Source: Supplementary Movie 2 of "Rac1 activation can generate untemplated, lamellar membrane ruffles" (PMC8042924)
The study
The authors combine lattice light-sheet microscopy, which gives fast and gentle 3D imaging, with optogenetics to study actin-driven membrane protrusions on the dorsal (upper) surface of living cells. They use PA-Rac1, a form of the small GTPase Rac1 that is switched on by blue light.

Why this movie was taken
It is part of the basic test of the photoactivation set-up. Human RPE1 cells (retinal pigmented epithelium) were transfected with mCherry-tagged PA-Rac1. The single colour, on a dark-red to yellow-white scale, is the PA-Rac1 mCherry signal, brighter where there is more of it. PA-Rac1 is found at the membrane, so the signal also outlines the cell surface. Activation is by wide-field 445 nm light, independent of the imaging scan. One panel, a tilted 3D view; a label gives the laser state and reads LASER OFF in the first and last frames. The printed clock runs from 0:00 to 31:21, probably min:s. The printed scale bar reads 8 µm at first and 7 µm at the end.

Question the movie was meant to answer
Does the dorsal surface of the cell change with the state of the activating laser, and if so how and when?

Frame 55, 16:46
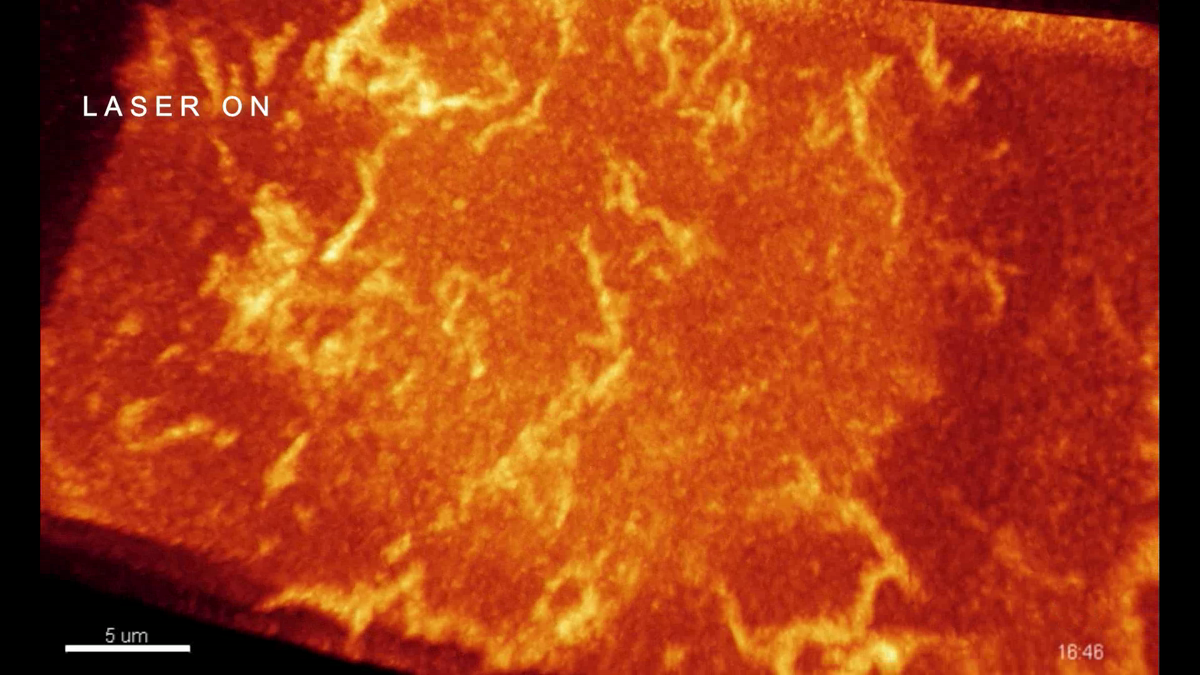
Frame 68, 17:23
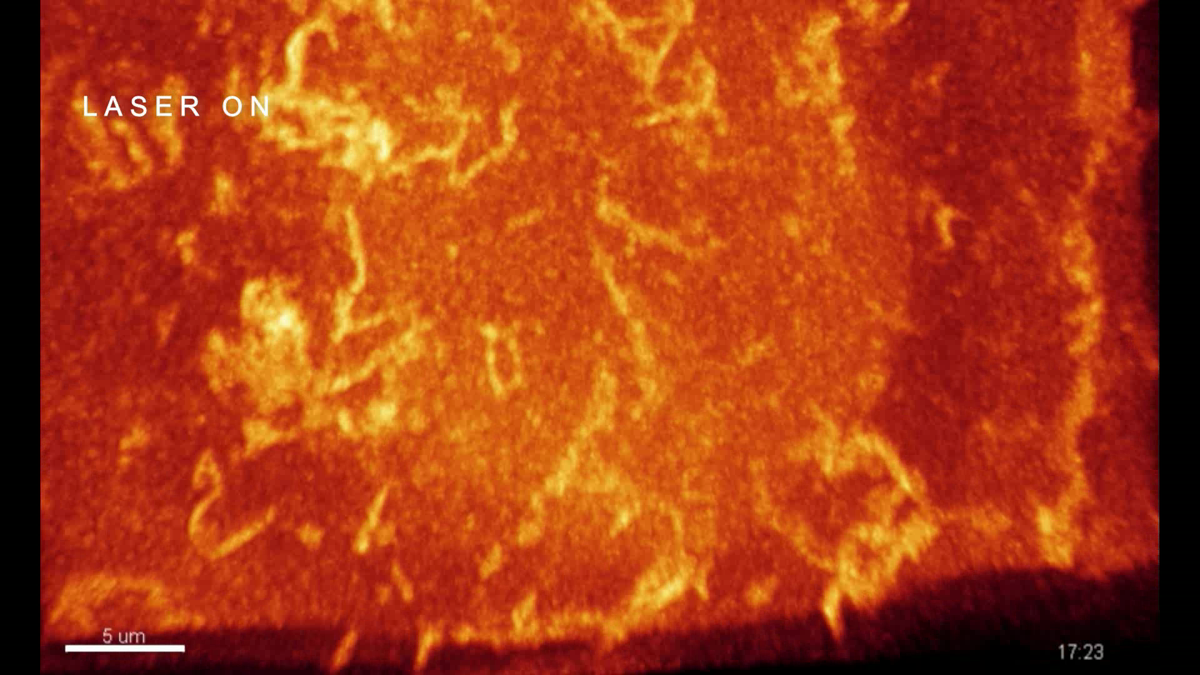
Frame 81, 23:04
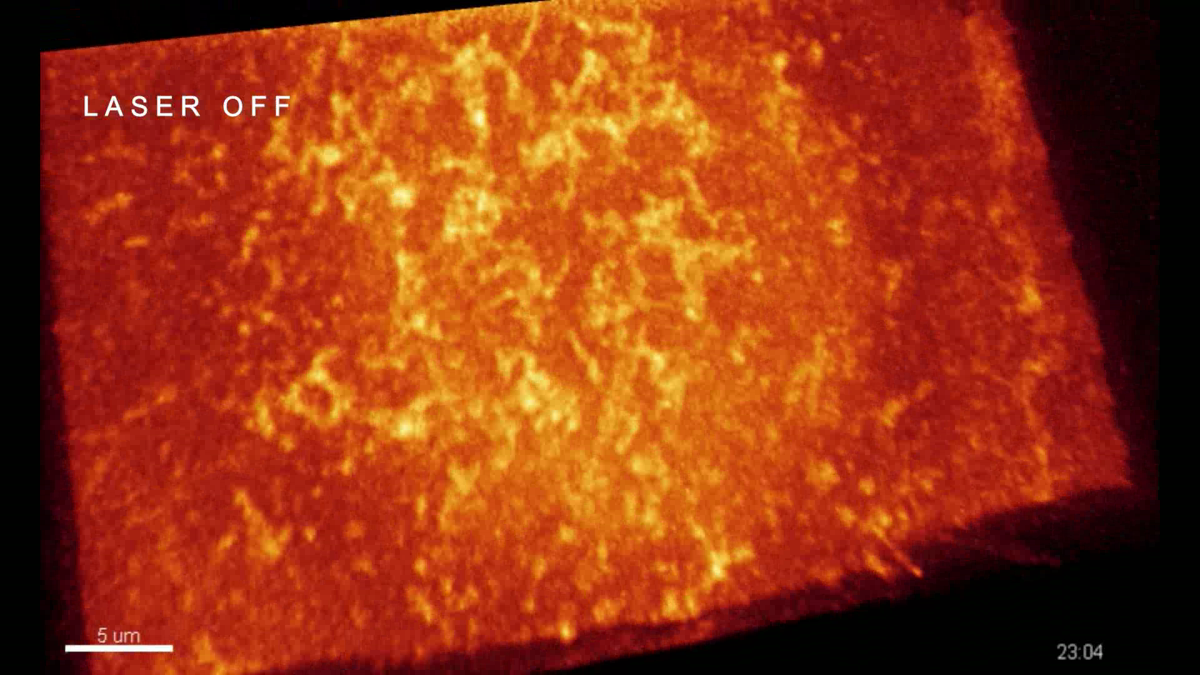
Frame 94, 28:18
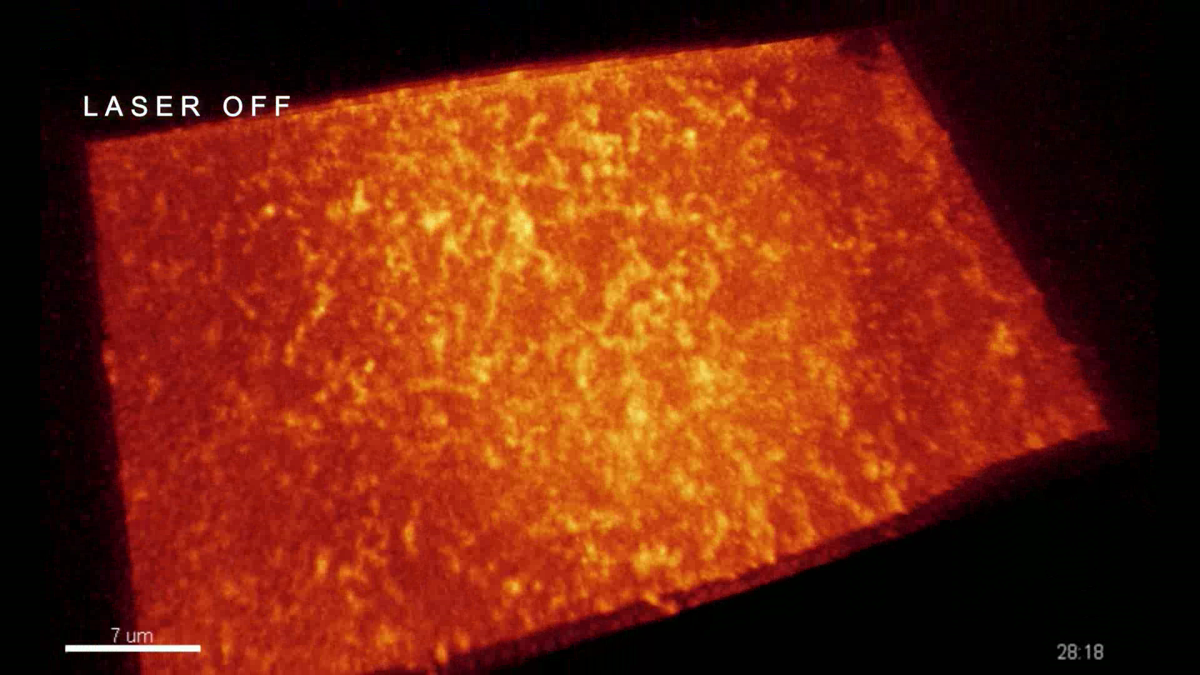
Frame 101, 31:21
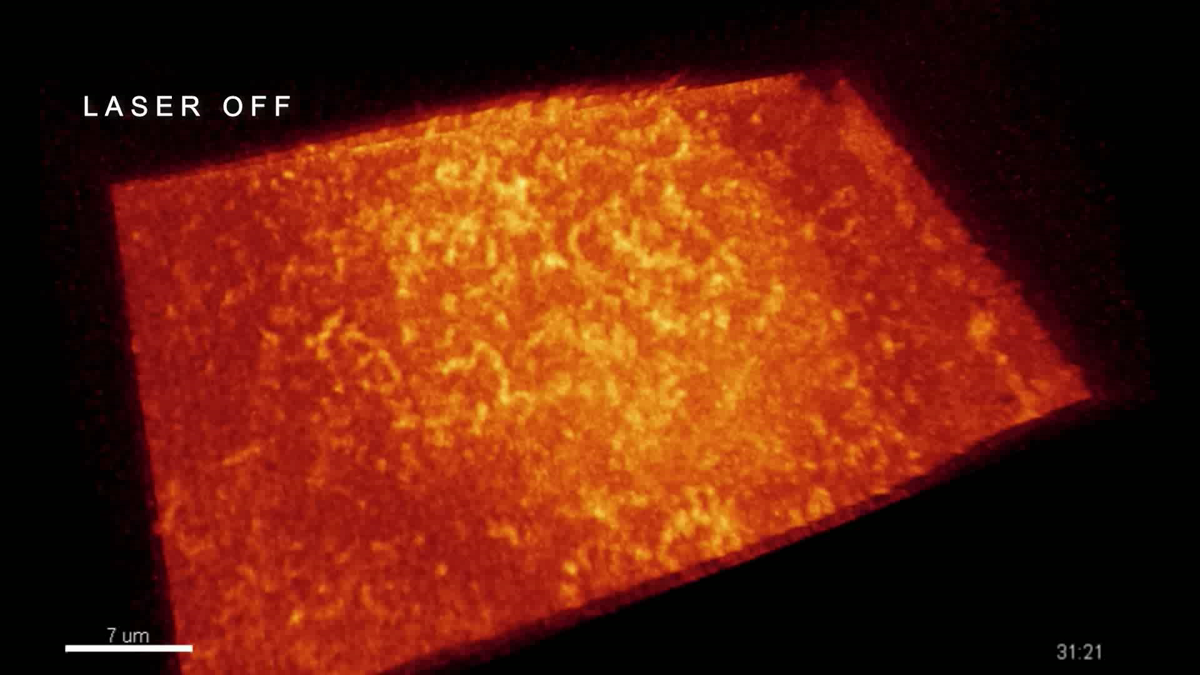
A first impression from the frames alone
Switching PA-Rac1 off may trigger a transient rebound of bold folds before the fine baseline returns. Seen: at 19:08 (lit) the dome carries thin, sparse ridges on smooth membrane. By 20:27, and clearly at 21:45 and 23:04, it carries more numerous, thick, curved folds, some on previously smooth membrane. These are coarser than the stubs of 0:00 and later give way to finer relief. The earlier notes measured raised relief of about 12% just before light-off and about 22% at 23:04. Recovery may therefore not be simple ruffle decay plus return of small protrusions; there may be an intermediate off-response. Inference: uniform Rac1 activation could suppress local patterning by engaging inhibitors or spreading WAVE thinly, so endogenous excitable patches reignite when it ends. Alternatively, collapsing ruffles could release membrane and actin and lower tension.

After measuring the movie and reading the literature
Ruffles crumple before fine cell-surface texture returns
In the one cell and one light-off event of this movie, the top of the cell passes for a few minutes through a crumpled, folded state before its fine texture returns, and most of those folds trace back to ruffles already present in the light rather than to a new burst of folding.

While PA-Rac1 is lit, this RPE1 cell carries a few long ruffles on smooth dorsal membrane. Does ending the light set off a new burst of folding, or do those ruffles fall apart while the resting texture grows back? The mechanism cannot be tested here: there is one light-off event in one cell, a rendered projection, and no reporter of actin, tension, Rac activity or WAVE.

The transient state is real in this event. After removing camera movement, dome relief rises from 0.0785 late in light to 0.092 two to three minutes after light-off, then returns to 0.081. It starts in the first OFF frame. A stretch where only the view turns gives a flat reading.

'Rebound' is less secure. Before any light, at matched scale, the surface was about 15% rougher than at the end, so the peak roughly regains the pre-light level. The lit level had drifted down, making the reference low.

Most folds are not new. Ridge overlap links 77% of ridge area at 21:45 and 67% at 23:04 to ridges visible at 19:08, against 23-35% by chance, and turnover is no faster than in light. A V-shaped ridge crumples into a cluster and another rounds into a blob. At 1-2 um from old ruffles, texture climbs to its resting value and stays.

Some measurements go the other way. A quarter to a third of ridge area is unlinked, the linking rule is lenient, and thin folds appear on smooth membrane. Coverage 0.5-1 um from old ruffles reaches 1.5 times its late level, confidence interval above 1, and a modest excess of bold folds farther out is not excluded. Shifted fragments or locally released membrane would explain the near excess as well as a true off-response.

Other cells show no burst: fold number rises soon after light-off in none of three events in two movies. In Movie 3 number falls although relief amplitude briefly rises; in Movie 5 relief is unchanged at one light-off and falls at the other, without a clear number trend.

The source paper already reports buckling, folding and collapse on deactivation (Figs 2 and 4), but uses this movie and Fig. 1f only for light-on. Two PA-Rac1 studies I opened describe prompt recession, or closure and shrinkage, of light-made structures.

I read this as ruffle break-up overlapping recovery of fine texture, about 70% likely as a description; its cause is untested. Excitable reignition is about 10%. Height maps from the original volumes, over several cells, would settle it.

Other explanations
1. True off-response: endogenous excitable patches reignite on release. For: immediate onset; unlinked folds; 1.5-1.8-fold excess at 0.5-1 um; possible modest excess farther out. Against: no clear overshoot at 1-2 um, turnover no faster than in light, no excess over pre-light relief, and no rise in fold number in 0 of 3 other light-off events. The test it needs, a Rac or WAVE reporter, cannot be run here. About 10%.
2. Membrane or actin released by collapsing ruffles gives new folds nearby. Fits the near-ridge excess; tension not measured. About 12% as the main account; compatible with the best explanation as a contributor.
3. Rendering, tilt, bleaching or sharpness. Against: rotation control flat within about 1%. Slow dimming could lower late-dark relief and exaggerate the overshoot against it. About 5%.
4. Ordinary drift of ruffles in light with the lit reference at a low point. Contributes to the size of the step, not to its timing. About 3% alone.

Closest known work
Nearest: PMC8042924 (opened; source), same cell type and probe, reports buckling, folding and collapse on light-off. Left over as new: only a time course of the return in one cell and a post-hoc excess 0.5-1 um from old ruffles.
PMC4029798 (opened): PA-Rac1 in PC-3 cells; extension and peripheral ruffling 'promptly receded'; dorsal ruffling not prominent.
PMC8203412 (opened): PA-Rac1 in RAW264 macrophages; premacropinosomes close (about 30%) or shrink and disappear within minutes, many forming Rab10 tubules; no fold burst described in the passages read.
PMC12874148 (abstract only): Rac negative-feedback models in HL-60 cells.
PMC5481797 (abstract only): circular dorsal ruffles as actin fronts in a bistable system.
Sci Rep 2013;3:2385 (PMC3737501), cited by PMC8203412 for PA-Rac1 on/off in macropinocytosis, was not opened.
Six searches showed no title or abstract opening reporting a dorsal fold rebound on Rac1 light-off.

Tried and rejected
- Whole-dome relief SD alone as proof of rebound: pre-light relief at matched scale is about as high as the peak.
- Skeleton length and median object length: too noisy.
- Left-margin ROI: relief flat then falling, 0.117 to 0.093, so the rise is not cell-wide.
- Automatic label detection failed through a wrong text position, then worked.
- Movies 4, 9 and 10 as replicates: unsuitable views.
- Movie 3's OFF label may not match the light exactly, since ruffles keep growing for over a minute after it (beam blocked by hand).
- Corrected from my first draft: I had said fold number falls in Movie 5 after OFF at frame 20; it fluctuates (67-87) without a clear trend, and I had left out the OFF event at frame 6.

